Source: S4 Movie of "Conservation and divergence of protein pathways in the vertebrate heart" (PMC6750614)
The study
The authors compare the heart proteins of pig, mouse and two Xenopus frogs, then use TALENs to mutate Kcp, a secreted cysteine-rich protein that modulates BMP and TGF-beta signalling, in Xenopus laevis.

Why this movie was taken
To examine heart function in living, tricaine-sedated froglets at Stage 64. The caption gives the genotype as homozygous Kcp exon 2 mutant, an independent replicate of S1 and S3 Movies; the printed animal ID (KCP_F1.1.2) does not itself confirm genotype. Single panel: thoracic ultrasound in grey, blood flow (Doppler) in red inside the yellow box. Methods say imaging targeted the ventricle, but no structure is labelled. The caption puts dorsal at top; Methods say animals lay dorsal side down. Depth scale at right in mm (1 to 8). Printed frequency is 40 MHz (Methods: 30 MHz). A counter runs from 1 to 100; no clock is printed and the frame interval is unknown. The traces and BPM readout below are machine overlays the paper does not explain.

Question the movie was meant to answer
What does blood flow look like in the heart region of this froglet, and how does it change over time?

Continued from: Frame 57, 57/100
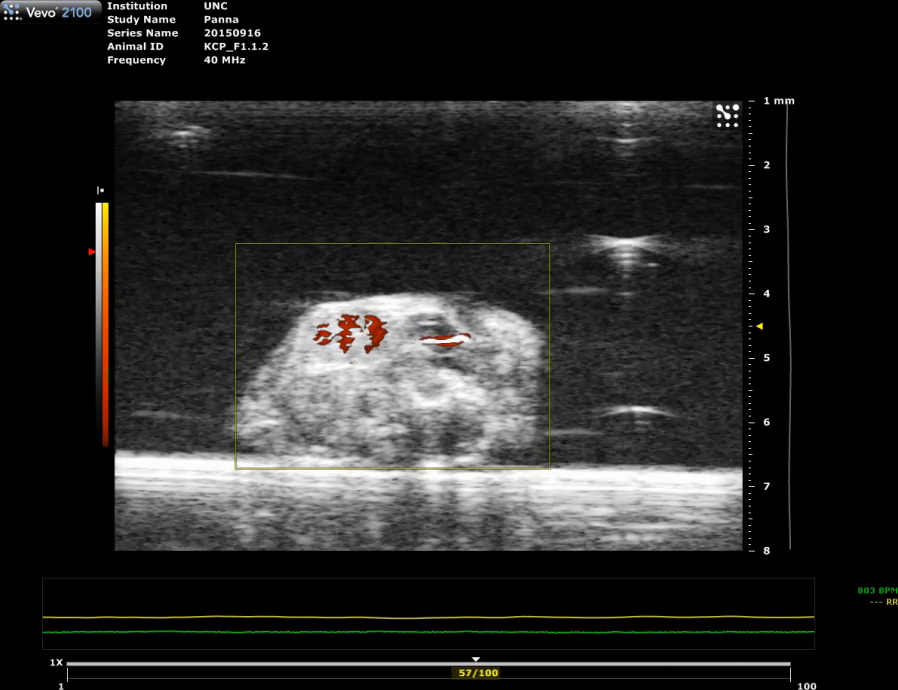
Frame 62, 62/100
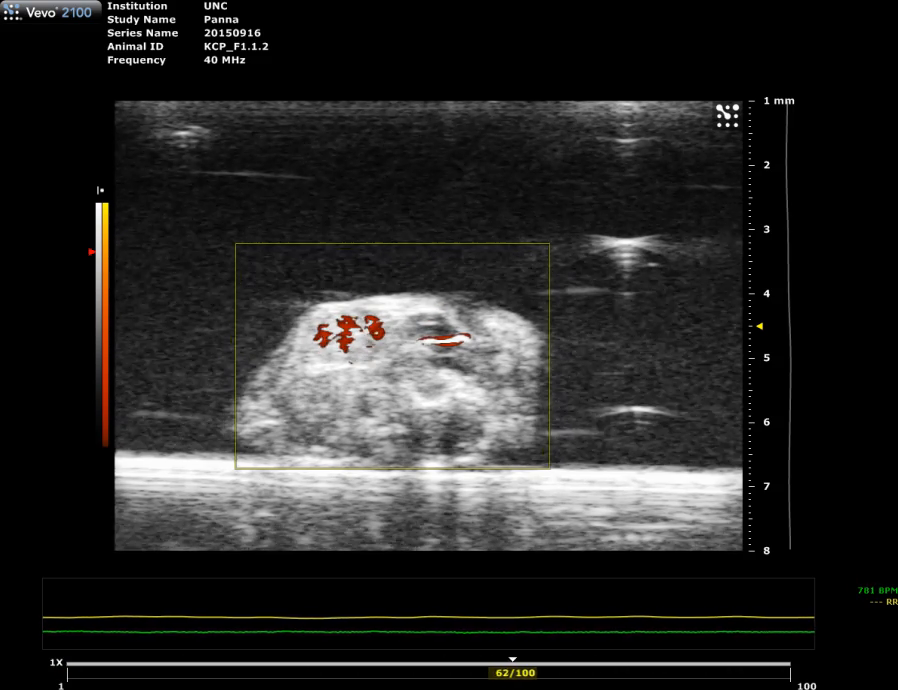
Flow is fading again from the deepest part of the space nearest the streak. Its column separates at the deeper end by about 60/100, leaving a small island there, and by 62/100 only a speck remains below a shortened upper part. Blood at that depth has probably slowed below the Doppler detection limit again.

This loss is shallower than the earlier ones. At 5–6/100 and 36/100 flow vanished from almost the whole deeper lobe, whereas now the upper half of that lobe keeps its signal. It also comes somewhat sooner, about 26 counts after the last. Recurrent flow therefore gains some support, but equal pulses do not. The tissue just deep to the patches begins to change its echo texture again at 61–62/100, as it did around the two earlier losses, while the skin and the deeper body remain still. A recurring local movement, perhaps of the heart wall, may be linked to the fading.

At the same time, the far fragments join into a compact patch by about 59/100 and the middle patch stays connected. Small trabecular spaces filling or emptying out of phase could explain this, as could tissue shifting through the imaging plane. No motion clearly returns to the dark space, and the streak is nearly steady. Filling and ejection still cannot be distinguished.

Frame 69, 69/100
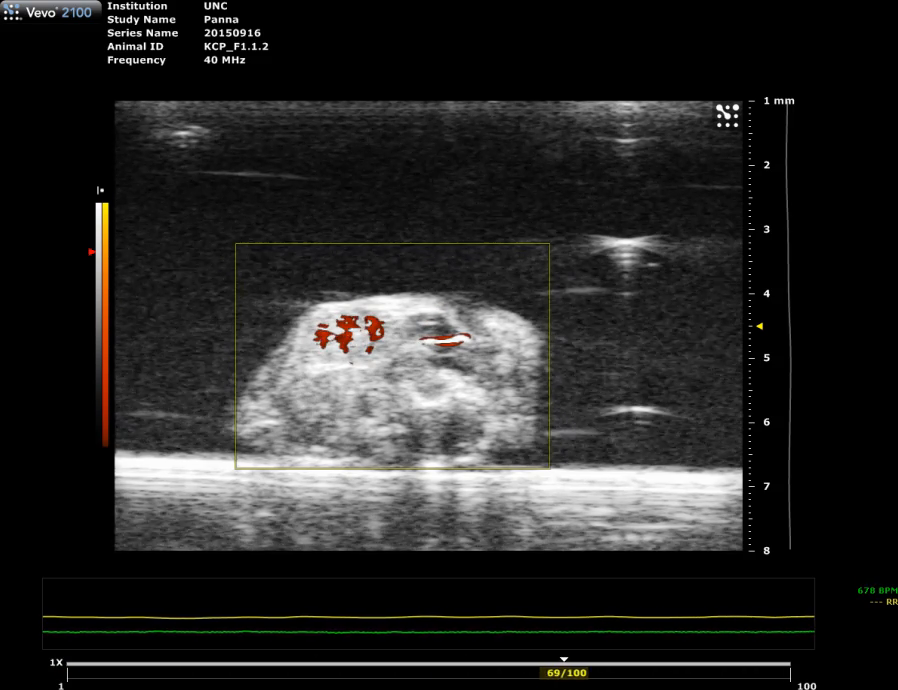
Blood flow is just returning to the deepest part of the space nearest the streak, after about seven counts without it. The speck left at 62/100 disappears almost at once, no clear flow shows there through 68/100, and a separate island appears abruptly at 69/100 while the shallower part keeps its signal throughout. Blood there has probably sped past the Doppler detection limit again, as when a new pulse reaches small ventricular spaces.

The island occupies the same depth as the separate spot that emerged near 40/100, deeper than the lobe that returned at 15 and 39/100. At this depth the returns are about 29 counts apart, but only two have been seen. The tissue just deep to the patches finishes its third brief change in texture by about 65/100, after those near 6–10 and 31–37/100. These movements, recurring about every 27–30 counts, are so far the more regular sign of a rhythm. They favour a beating wall over random flicker, but such movement could also carry the small flow spaces in and out of the plane.

The far patch splits, its deeper part now meeting the middle patch. The dark space stays free of detectable motion, the streak is nearly steady, and the returns cannot be assigned to filling or ejection.

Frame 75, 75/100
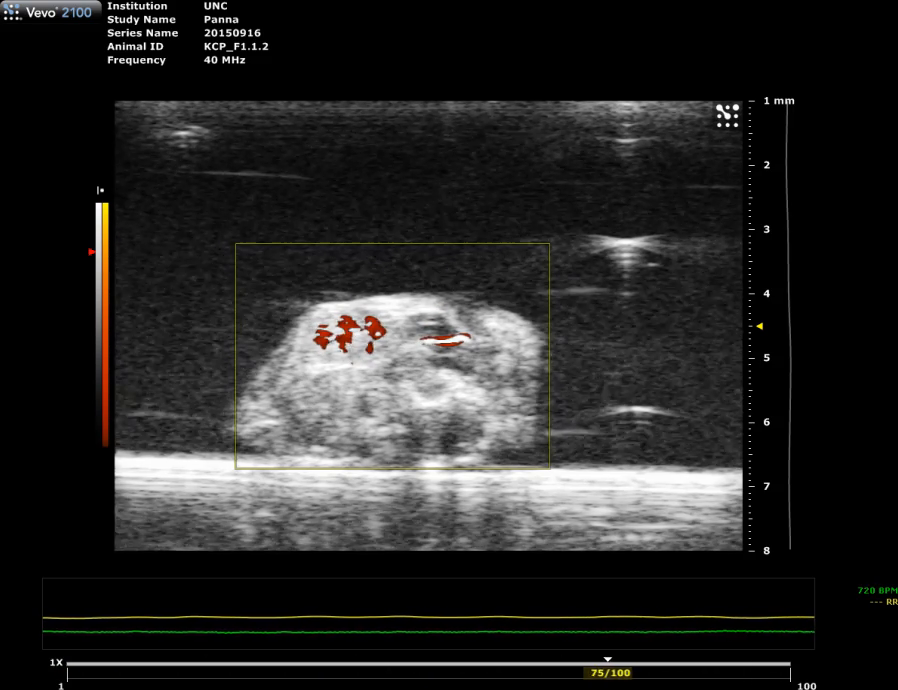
Blood flow is recovering in the deepest part of the space nearest the streak. The island that appeared at 69/100 persists through every count, fills out by about 73/100, then draws into a teardrop pointing at the shallower part and all but touches it by 75/100. The shallower part meanwhile fills in around its hollow, so blood is probably moving faster through both.

This persistence makes the return at 69/100 more than a flicker. The spot at the same depth in the previous cycle appeared near 40/100 and did not join the shallower part until about 54/100, so the two deep channels may be approaching each other sooner this time. Such a difference in course would be expected if small trabecular spaces fill or empty unevenly from one cycle to the next. Slight shifts of the imaging plane could also contribute, although the tissue around the patches is quiet over these counts.

The far patch loses its contact with the middle patch, another brief link. The streak and dark space are unchanged, and no wall contraction marks a phase.

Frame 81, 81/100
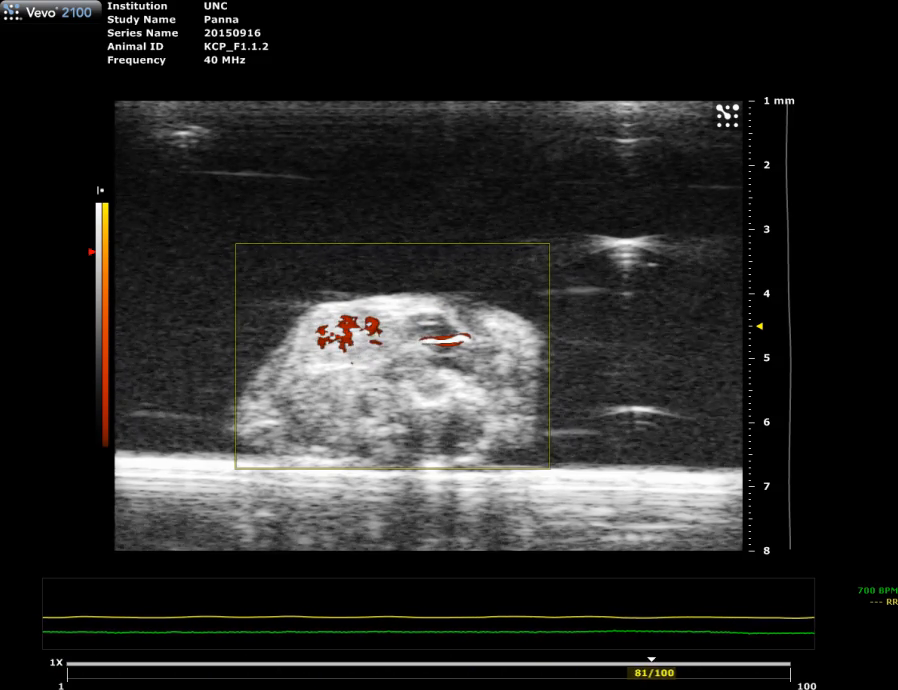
Flow in the deeper part of the space nearest the streak joins up only briefly and then falters. The teardrop seen at 75/100 meets the shallower part at 76/100, but shrinks to a dot at 77/100, which persists until 80/100. A flatter island forms slightly closer to the body surface, becomes separate at 80/100 and persists at 81/100, while the shallower part narrows and opens around its hollow. Blood here has probably slowed toward the Doppler detection limit, with weak flow remaining along a slightly different path.

This weakening comes only about 16–20 counts after the last loss, so flow still looks recurrent but not regularly spaced. The tissue around the patches shows none of the brief texture change that accompanied the earlier losses. Movement through the plane is therefore a less likely cause here, and a real slowing of blood more likely.

Meanwhile the far fragments join and reach toward the deeper part of the middle patch, which otherwise holds its form, so flow again shifts unevenly among neighbouring spaces. The dark space shows no Doppler motion, the streak is nearly steady, and no wall contraction marks filling or ejection.

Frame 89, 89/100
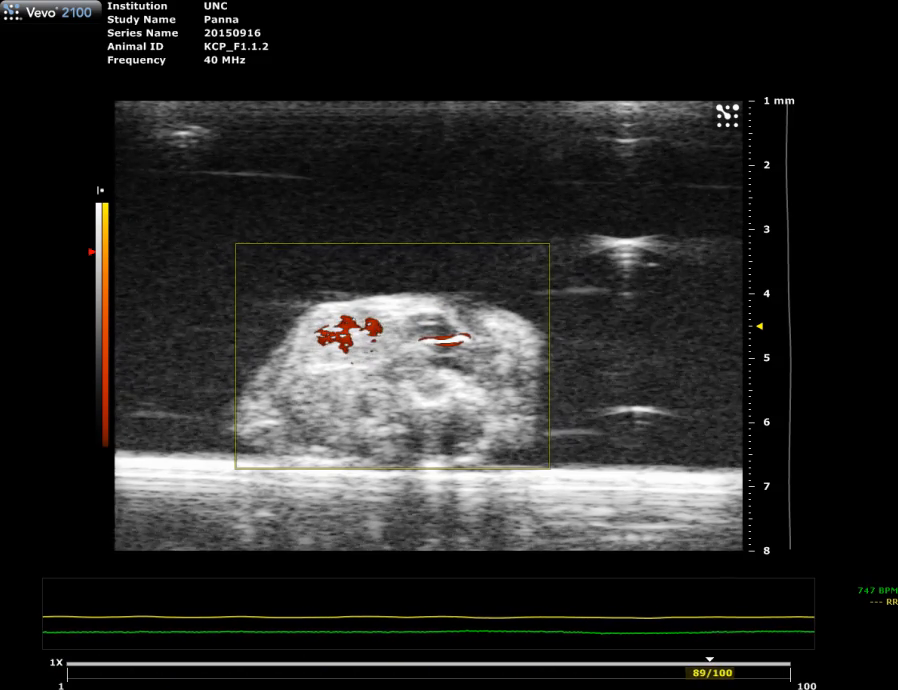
Blood flow is spreading through the far side of the cluster while almost vanishing from the deeper part of the space nearest the streak. The far patch joins the middle one by about 83/100 and the connection broadens over the next few counts and holds to 89/100, a wider and more lasting link than the earlier brief contacts. The near island lingers to 87/100 and is only a dot at 89/100, so the weak resumption I noted at 81/100 did not develop. Yet the shallower near flow fills most of its hollow and becomes compact, so the near space is not simply emptying.

Across the movie so far, the middle patch tends to be largest when deep near flow is smallest, whereas the far patch does not follow any such rule. Blood may be shifting between adjoining near and middle spaces of a trabeculated ventricle, while the far space follows its own course. Signal hovering near the Doppler detection limit could produce the same exchange. The tissue just deep to the patches begins to change texture again at about 89/100, close to when a fourth such movement would be due. The streak is nearly steady, and nothing identifies filling or ejection.

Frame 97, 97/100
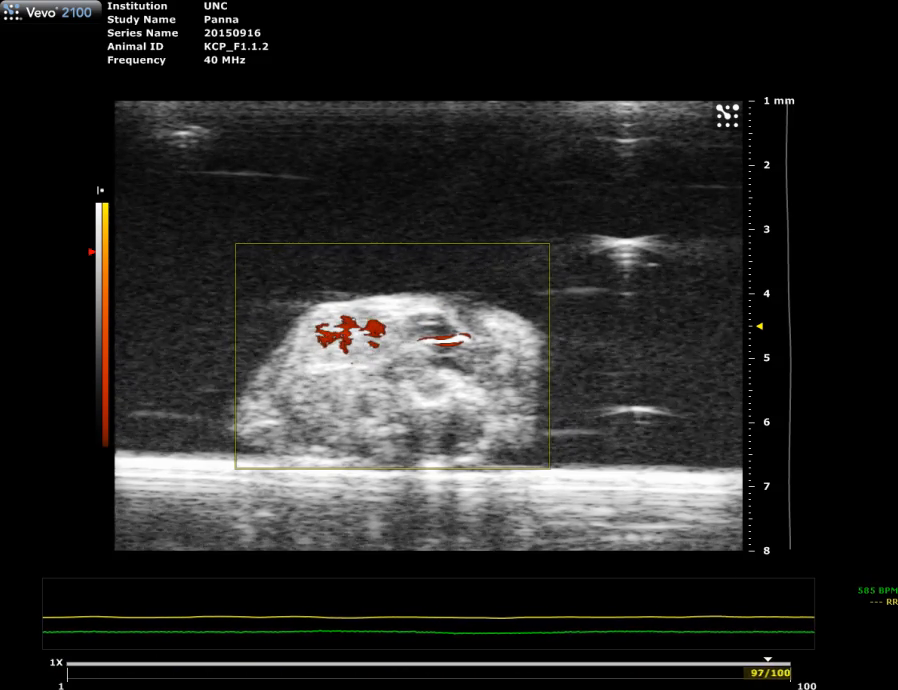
Blood flow is returning to the deeper part of the space nearest the streak, while the far and middle spaces stay connected. Near flow first broadens and a deeper spot flashes on at 90–91/100, but the spot is gone by 92/100 and the patch narrows by 93/100. A new island then forms below the near patch by 96/100 and is clear at 97/100, probably as blood there again moves fast enough for Doppler to detect.

The flash coincides with a fourth brief change in the echo texture of the tissue just deep to the patches, at about 89–92/100. Earlier ones came near 6–10, 31–37 and 61–65/100, so this local movement recurs about every 27–31 counts. The flash may thus be tissue movement as much as blood. The later island appears while that tissue is quiet, which makes it better evidence of flow. The returns of flow themselves, at about 15, 39, 69 and 96/100, are less regular and not always at the same depth.

The far–middle link, though more notched, has now lasted about 14 counts, which suits a continuous channel better than the earlier flickering contacts. The streak is steady, and the BPM readout falls from 747 to 585 without a matching change in flow.

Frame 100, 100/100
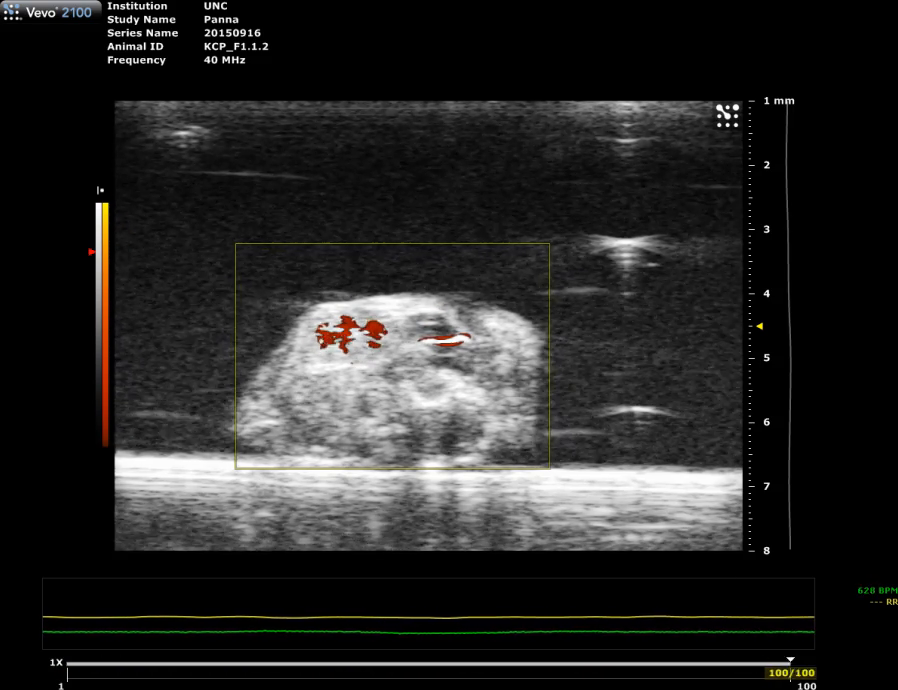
Blood flow continues to recover in the deeper part of the space nearest the streak. The island present at 97/100 persists to 100/100 and widens until it almost meets the enlarging shallower patch, so this return is more than a flash. Meanwhile the far patch breaks up on the side nearest the body surface, but its deeper part stays joined to the middle patch. Blood is probably slowing in one small space while it quickens in another.

Across the movie, the near space repeatedly loses and regains flow at unequal intervals of roughly 20–30 counts, while its neighbours change on different schedules. The tissue just beneath the patches shifts its echo texture more regularly, about every 27–31 counts, often near a loss. Weak pulsatile flow in a beating heart would explain this pairing, but tissue carried through the plane and signal near the detection limit leave it unproven. The streak stays steady to the end, more like a moving or strongly reflecting interface than pulsing blood.

The froglet therefore has detectable motion, probably blood, in the heart region. With no clear wall contraction and no known frame interval, the movie alone gives neither a heart rate nor evidence of normal or impaired function.

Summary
A frog heart fills one spongy ventricle from two atria and ejects into the conus arteriosus. In this reported Kcp mutant froglet, Doppler shows weak motion in a cluster of small patches within 1 mm of the surface nearest the probe, probably blood moving among ventricular trabeculae. Deep in the patch nearest the streak, flow was lost by 5/100, 35–36/100 and, at its deepest end only, 62/100. It returned at about 15, 39–40 and 69/100, faltered after 76/100, nearly vanished by 88/100, flashed at 90–91/100 and returned at 96–97/100. The far patch followed a different schedule, breaking up around 15, 29 and 45/100, and was linked to the middle patch from about 83/100. The tissue just deep to the patches briefly changed echo texture at about 6–10, 31–37, 61–65 and 89–92/100 while the deeper body stayed still, so a small local movement recurred about every 27–31 counts. A spot of motion crossed the dark space, and a short bright echo within it, from 45 to 52/100. The streak stayed nearly constant, more like a reflecting interface than pulsing blood; in another mutant movie (S1) a similar steady rim surrounds a bright echo while the blood pool beside it pulses.

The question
The movie answers this partly. Flow appears as several small, shallow patches, about 0.19–0.26 mm² in all, whose signal stays near the bottom of the display scale. They never vanish together but change shape separately. Repeated loss and return at the deeper near site, with recurring tissue movement beside it, suggests a slow beat of roughly 28 counts, but the flow changes alone are too irregular to prove one and movement through the plane could cause part of them. The single-hue scale looks like power Doppler, which carries no direction of flow (PMC8874785), so filling and ejection cannot be separated. The frame interval is missing, and the BPM readout (503–874) is implausible.

The other movies show what a clear pulse looks like. In the wild-type froglet (S2) one large pool swells and shrinks as a whole between about 0.5 and 0.9 mm², usually every 16–17 counts, and the skin echo shifts slightly with it. Pools in the mutants of S1 and S3 also pulse as a whole, about every 13–15 counts. The weak, patchy, uncoordinated signal here is therefore not a constant feature of the mutants; an off-centre plane, deeper sedation or a weaker heart could explain it, and a single animal cannot decide.

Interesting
First, local tissue movement and loss of deep near flow often coincide (6–10, 31–37, 61–65/100), but the later faltering near 77–88/100 has no such partner. The movement may be the ventricular wall beating, or breathing. Confidence is moderate that it recurs and low for its source. At 31–33/100 a wider twitch also brushed the skin. M-mode through the patches with a true ECG and known frame times would test it.

Second, the spot in the dark space lasts eight counts, drifts about 0.17 mm deeper through a stationary echo, and does not recur. It could be a particle or parcel of blood, or a leaflet. Confidence is low for any of these. Contrast to show whether the space holds blood, with M-mode through the echo, would help.

Third, the middle patch tends to grow as deep near flow shrinks, whereas the far patch is not tied to either. Adjoining trabecular spaces may exchange blood, or signal may simply hover near the detection limit. Confidence is low. High-frame-rate Doppler at several gains, followed by histology of the same plane in mutants and wild-type siblings, would distinguish these.

